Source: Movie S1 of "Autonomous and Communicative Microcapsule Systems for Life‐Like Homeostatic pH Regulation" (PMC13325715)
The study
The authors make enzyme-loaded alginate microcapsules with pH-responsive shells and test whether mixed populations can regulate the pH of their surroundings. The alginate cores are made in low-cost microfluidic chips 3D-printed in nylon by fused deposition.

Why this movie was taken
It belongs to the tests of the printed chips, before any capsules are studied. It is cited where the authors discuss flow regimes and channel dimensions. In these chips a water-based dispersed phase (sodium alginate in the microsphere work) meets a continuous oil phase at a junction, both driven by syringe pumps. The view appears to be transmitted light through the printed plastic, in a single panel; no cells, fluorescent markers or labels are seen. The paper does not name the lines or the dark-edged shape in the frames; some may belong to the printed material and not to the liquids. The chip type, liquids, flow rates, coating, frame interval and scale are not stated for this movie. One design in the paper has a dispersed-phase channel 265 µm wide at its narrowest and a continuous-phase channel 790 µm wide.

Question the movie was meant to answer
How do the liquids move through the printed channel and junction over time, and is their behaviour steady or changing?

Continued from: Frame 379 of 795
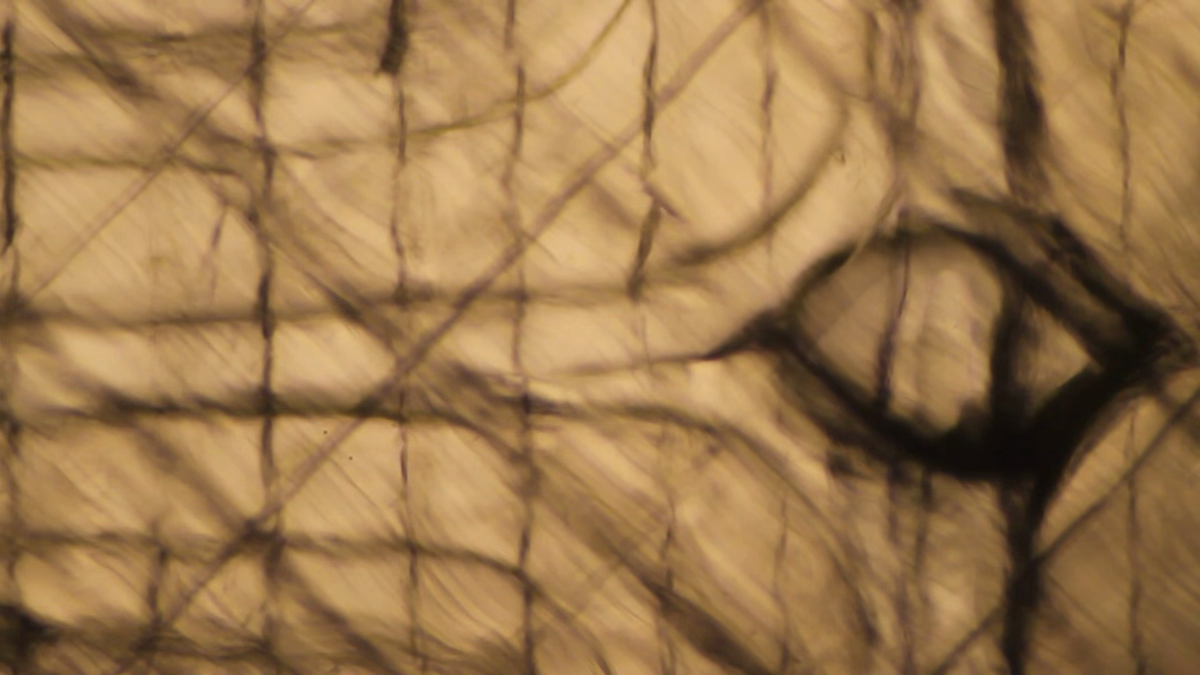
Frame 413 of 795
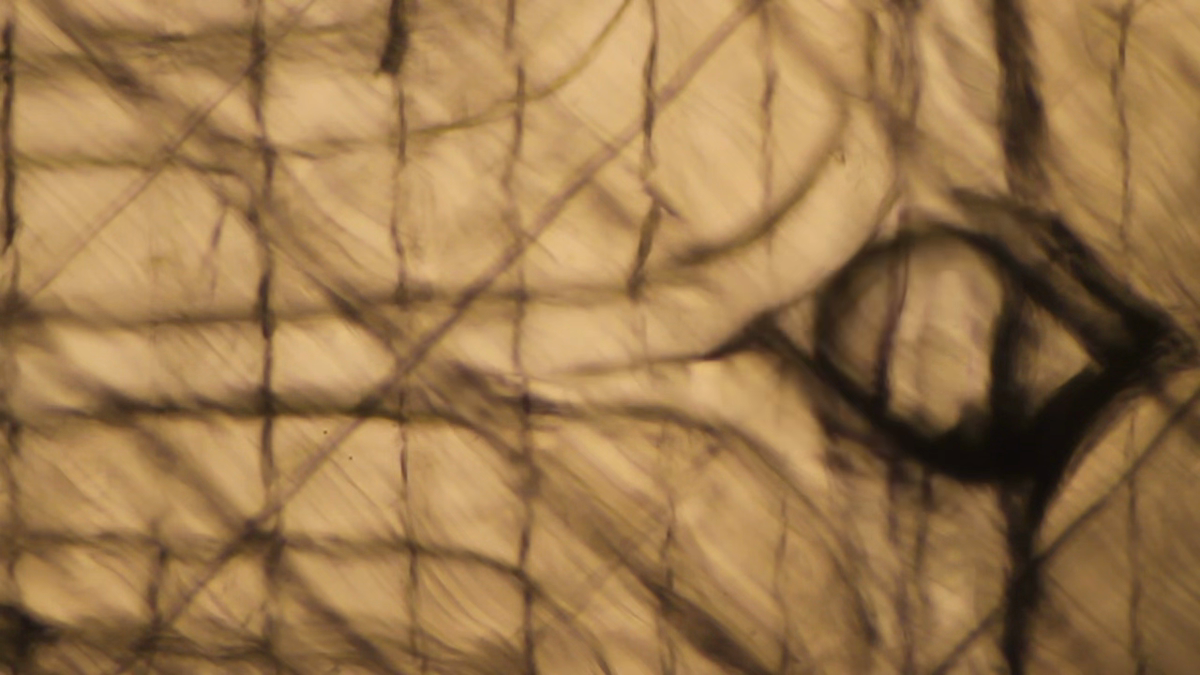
The junction completes a fifth cycle, slowly overfilling and then releasing abruptly. For over 20 frames the dispersed phase swells past its inlet, again much farther over the flank opposite the leading rim. Recurrence on that side points to a fixed bias, perhaps a wider gap or weaker oil flow there.

Within about five frames a shaded body occupies the outlet, its dark margin running back to the point while the inlet is still full and some shading remains outside the larger-lobed flank. At this stage the body is still broadly tethered, so the lobe is probably draining downstream before the neck thins. Two frames later the body lies separate and far downstream, with clear liquid behind it, and the front has already recoiled; the outlet then clears. The break falls within those two frames, and the free drop shows that recoil accompanies pinch-off.

The release comes about 90 frames after the last, so the flow remains pulsed but nearly periodic, with no visible drift toward jetting or co-flow.

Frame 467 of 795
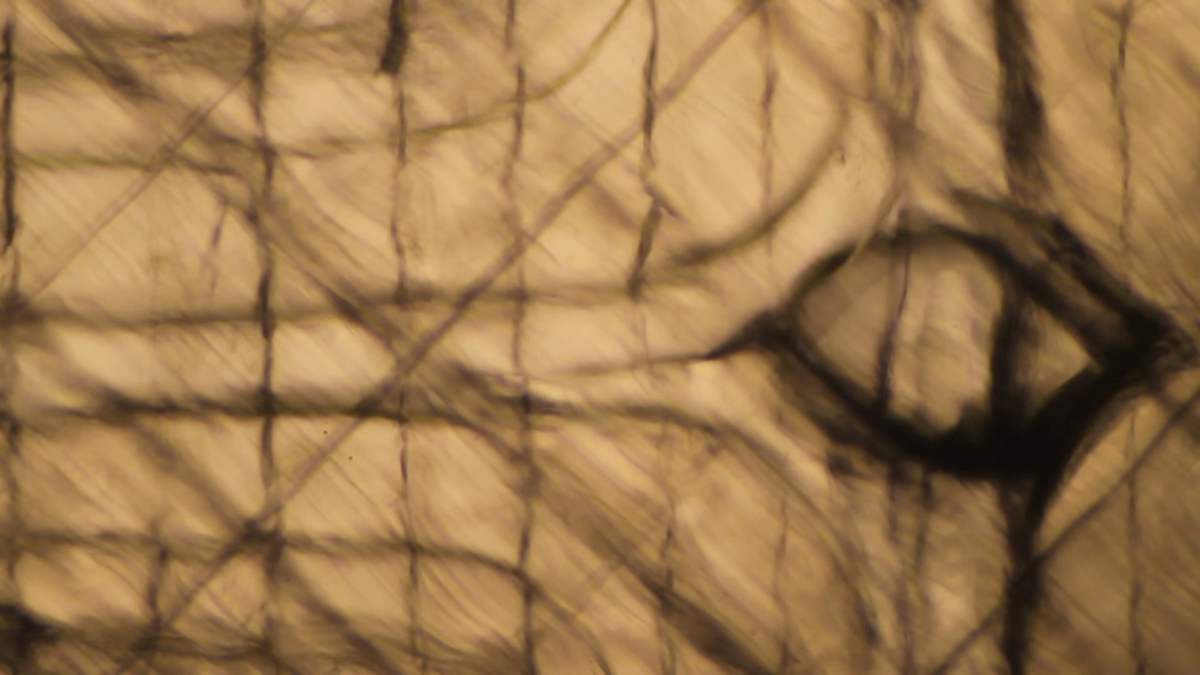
The dispersed phase loads the inlet for a sixth time without releasing; the outlet stays clear. Its rounded front barely moves over the first third of the interval, then advances faster until the tapered interior reaches almost to the point and the pale pocket, probably oil, is displaced.

The dark rim appears partway along the usual flank while that pocket still separates the front from the point. The interface therefore meets this edge before the tip is full, so spilling on this side probably begins upstream of the tip. The shaded band outside the opposite flank widens only late, again where the larger lobe has tended to grow.

A similar stage returns about 88 frames after the last, as in the two previous loads. Slow loading takes up well over half the cycle, whereas collapse and recoil take only about ten frames. The repeat rate is thus probably set mainly by how fast the pump refills the junction, with pinch-off adding little time.

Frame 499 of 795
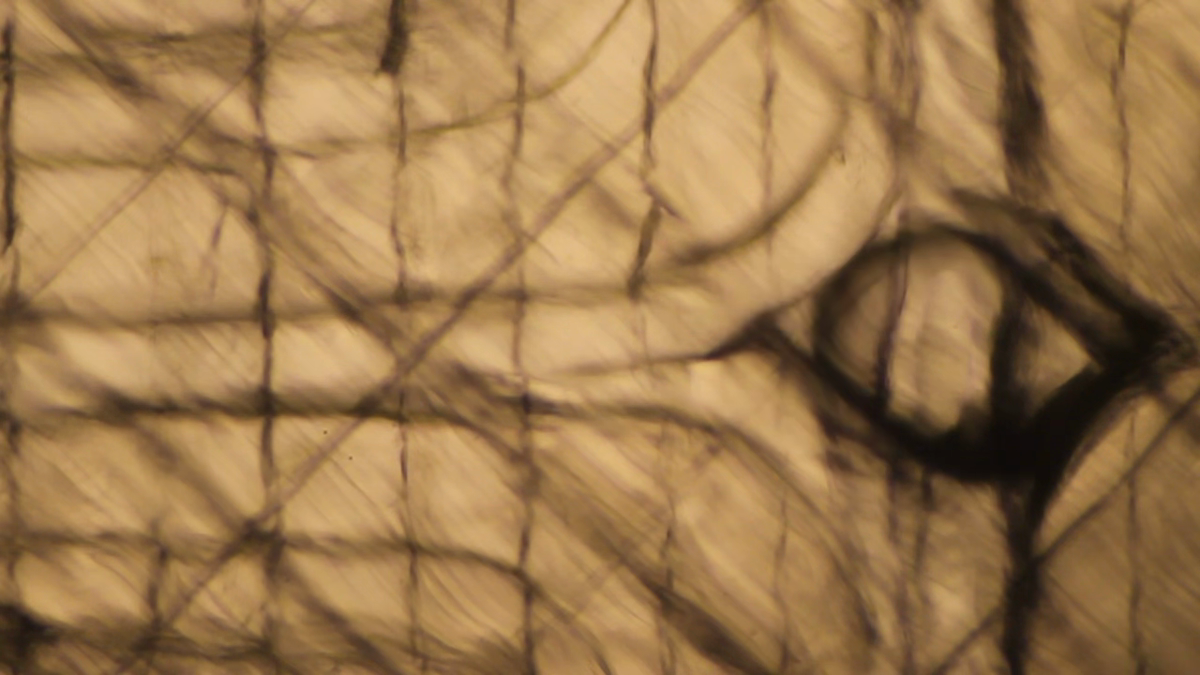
The junction completes a sixth cycle and again sheds a separate portion of dispersed phase into the outlet. The liquid first swells slowly past its inlet, mainly over the flank that has favoured the larger lobe. Within about five frames it spreads across both flanks and pushes a blurred, rounded front into the outlet, while the inlet is still full to the point.

By about six frames later, a shaded segment with a dark margin lies well downstream in the outlet, with clear liquid between it and the point, and the inlet front has already recoiled to a rounded shape. The gap shows that the neck has broken. The segment spans the outlet and looks two to three times as long as the channel is wide, as expected of a plug squeezed off by oil, although motion blur may stretch it.

The segment is then gone from view and the front barely moves. This release comes about 84 frames after the last, sooner than the earlier 87–90. Drop production is thus nearly periodic, but its spacing varies by several frames.

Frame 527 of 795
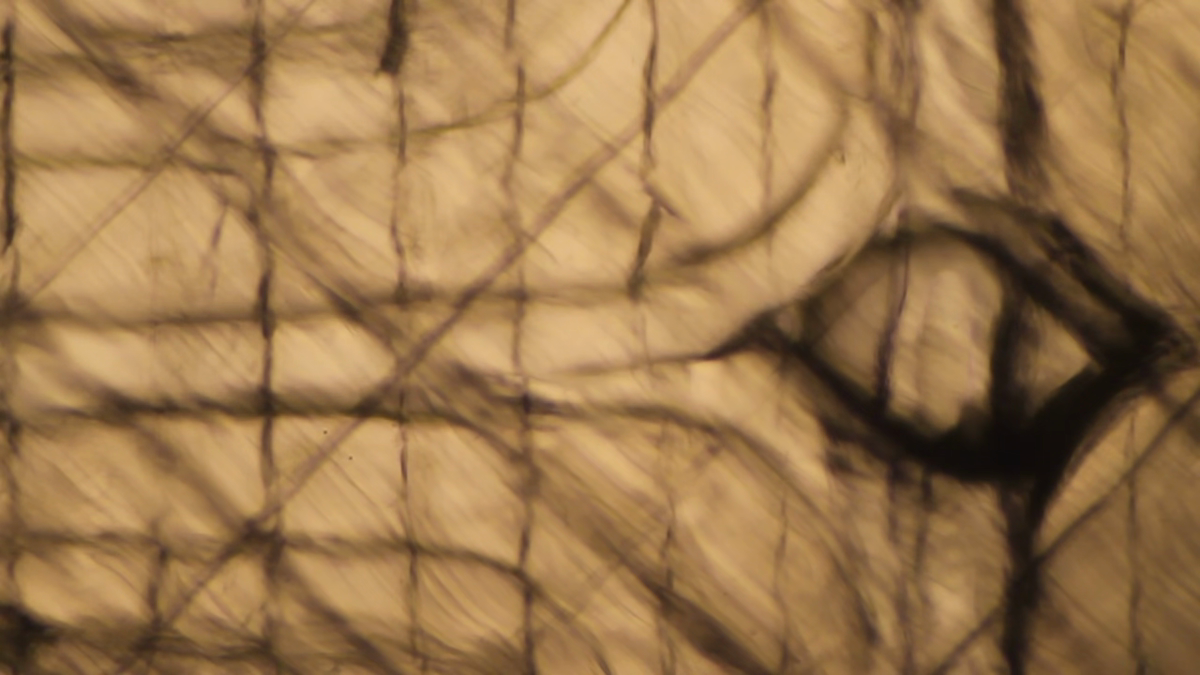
The dispersed phase has begun its seventh load and is still confined to the inlet, with the outlet clear and no sign of release. The front barely moves over roughly the first half of the interval, then creeps forward and narrows from a broad arc toward a wedge. A small pale pocket, probably oil, still separates it from the point.

Throughout the advance, the front bulges toward that pocket. This suggests that oil wets the printed walls better than the dispersed phase does, the condition that favours water-in-oil drops, although the coating and liquids are unknown. As the inlet narrows, such a front must curve more tightly, so interfacial tension increasingly resists the pump.

Near the end, a thin dark rim starts partway along the usual flank, before the tip is full. It repeats the early spill seen in the sixth load and again favours a fixed local cause. The cycle shows no visible change in character so far.

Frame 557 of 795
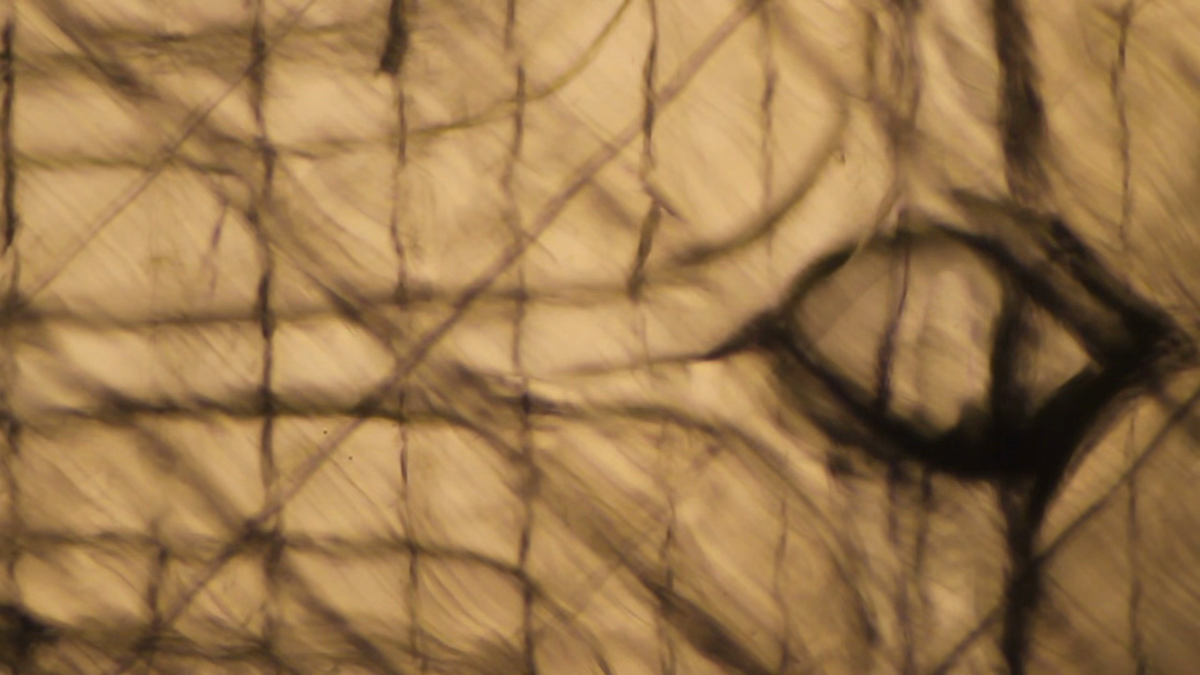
The dispersed phase completes its seventh filling of the inlet and shifts from moving forward to bulging sideways, without yet releasing. Over roughly the first half of the interval, the pale pocket ahead of the front, probably oil, closes as the clear interior reaches almost to the point. After that the front advances little. Instead, the dark rim along the usual flank lengthens to the point and thickens, and the shaded band outside the opposite flank widens slightly.

With the tip nearly full, further pumped liquid probably has to go into curving the interface outward over the printed edges. Interfacial tension still holds it there, and because the bulge is small, the oil passages are probably still mostly open. That would explain why the liquid is not yet swept into the clear outlet.

A similar stage returns about 86 frames after the last, slightly sooner than the 88 of earlier loads. The flow remains pulsed but nearly periodic, and the order of loading is unchanged.

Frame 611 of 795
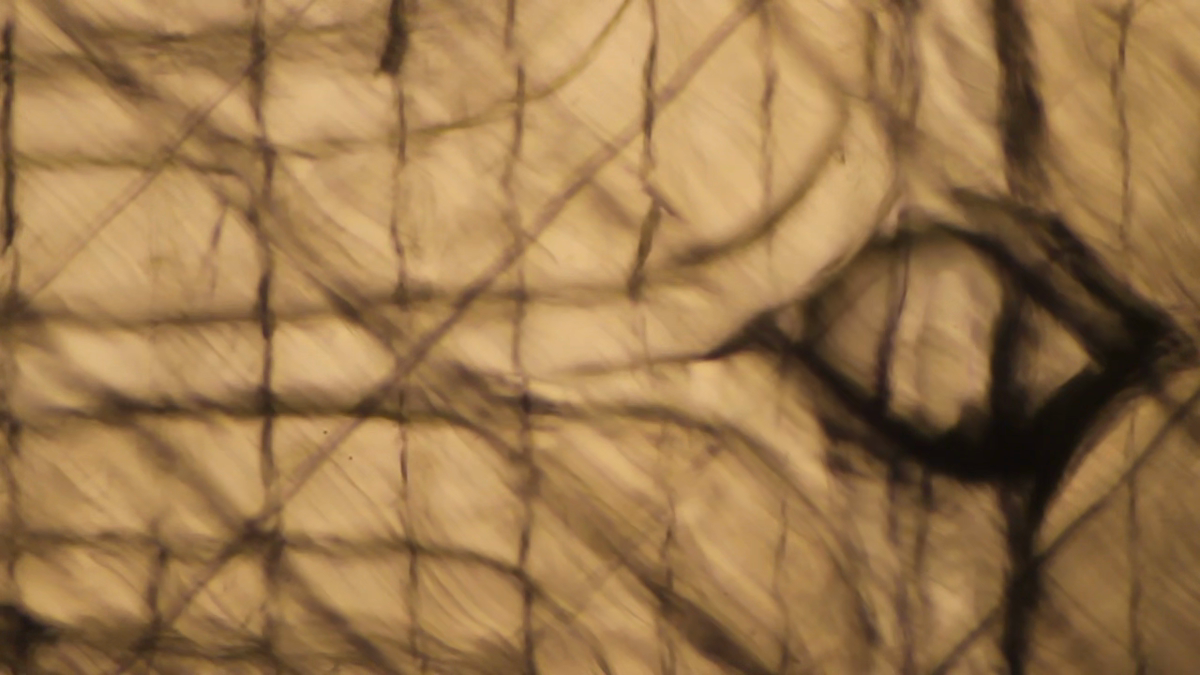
The junction completes a seventh cycle and begins an eighth load. The dispersed phase swells only slightly at first, then spills much faster, wrapping both flanks and reaching the far end of the dark point, again with more bulk opposite the usual leading rim. This acceleration need not mean faster pumping: once the interface curves past its tightest state at the printed edge, interfacial tension probably resists it less, so liquid held back upstream can rush out.

Within the next nine frames the lobe is gone, the outlet is clear and the front is rounded and set back, with a pale pocket, probably oil, ahead of it. In between, a body lies free in the outlet while the inlet is still full to the point and only small remnants of the lobe remain on its flanks; two frames later the front has recoiled. The break therefore comes before the recoil, as expected if interfacial tension pulls the front back once the neck is gone. The front then barely moves before creeping forward and starting to taper.

A comparable lobe stood at frame 133; five cycles since then average about 88 frames each, which favours sustained, nearly periodic dripping or squeezing over drift toward jetting.

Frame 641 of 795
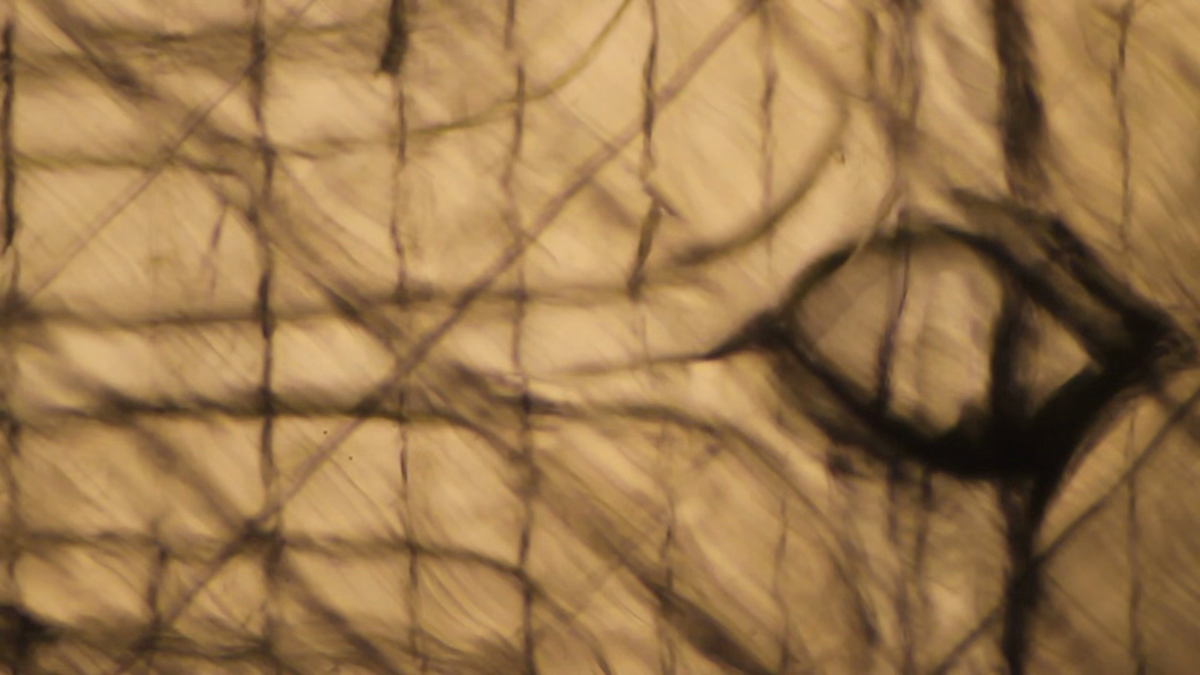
The dispersed phase nearly completes its eighth filling of the inlet and has not released; the outlet stays clear. Its blunt front narrows steadily into a wedge, and by the end the pale pocket ahead of it, probably oil, has all but gone. The oil must still have a way out through the mouth, so the early bulge along the usual flank does not seal the tip.

That flank's dark rim appears early in the interval, well before the tip fills, then thickens and lengthens almost to the point. The opposite flank changes little beyond slight late shading. Because the tip keeps advancing while the rim grows, most of the pumped liquid probably still goes forward, with only a small share curving the interface over that edge.

The nearly filled stage returns roughly 86 frames after the last. Loading thus remains repeatable, including its one-sided start, which again points to a fixed asymmetry in the printed edge, wetting or oil supply.

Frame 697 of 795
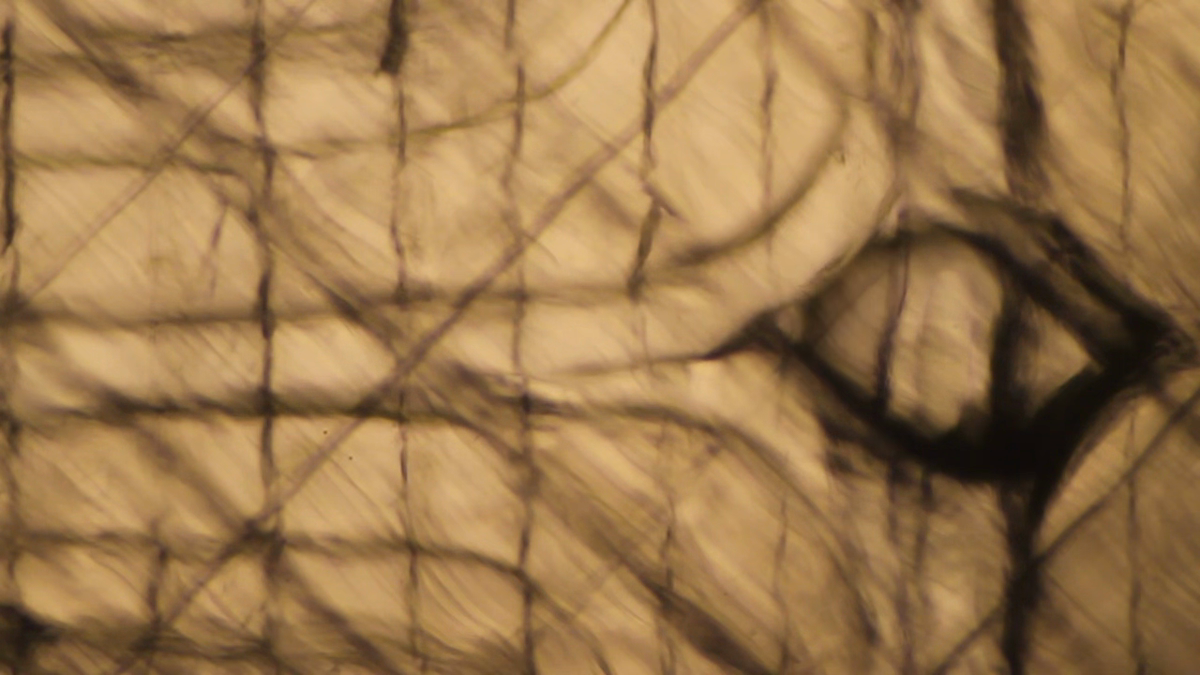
The junction completes an eighth cycle and begins a ninth load. The dispersed phase first swells slowly, with the usual leading rim thickening and the shaded band outside the opposite flank widening. Within the next ten frames it surges over both flanks and pushes a rounded, blurred front into the outlet while the inlet is still full.

At that moment a dark outer margin runs almost unbroken from the inlet, along the leading flank, to the outlet body. The two are thus probably joined by a broad bridge over the printed edge, rather than only by a thread at the point. This is the connection that oil must thin. Within a few frames the body is separate and far downstream, with clear liquid behind it, and the front has recoiled, so the bridge has broken. Nine frames after the surge the outlet is clear; the front then creeps forward into a wedge, with a pale pocket, probably oil, still ahead.

This release follows the last by about 85 frames, so the flow remains pulsed but nearly periodic.

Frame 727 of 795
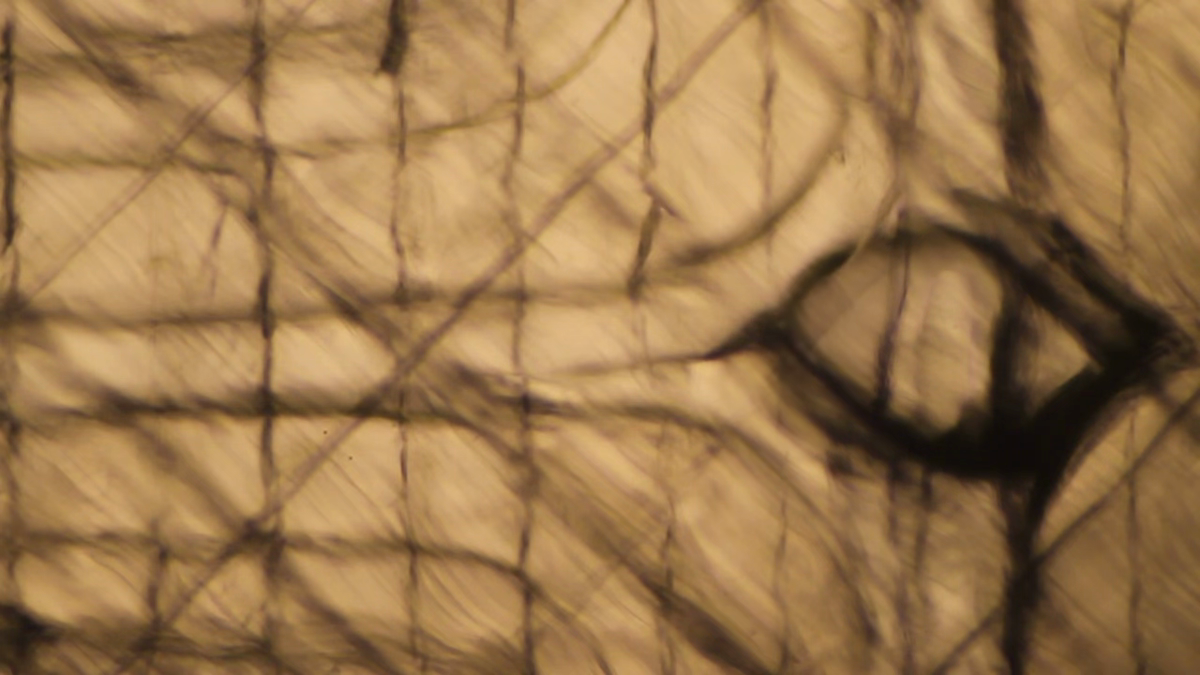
The dispersed phase completes its ninth filling of the inlet and begins to bulge over its sides, but it has not released: the outlet stays clear. The front first presses into the pale pocket, probably oil, which closes around midway through the interval. The usual flank's dark rim then lengthens and thickens almost to the point, while the shaded band outside the opposite flank also widens. Spilling is therefore under way on both sides, though the leading rim remains the sharper of the two.

Meanwhile, the shading just behind the point fades until the tip is nearly clear. The steeply curved interface, which bends light away, has probably moved out of the tip to the printed edges, leaving the tip filled through more of its depth. Interfacial tension still holds the liquid there against the pump and the oil.

A nearly filled stage returns within roughly 85–90 frames of the last, so the flow remains pulsed and nearly periodic after eight releases.

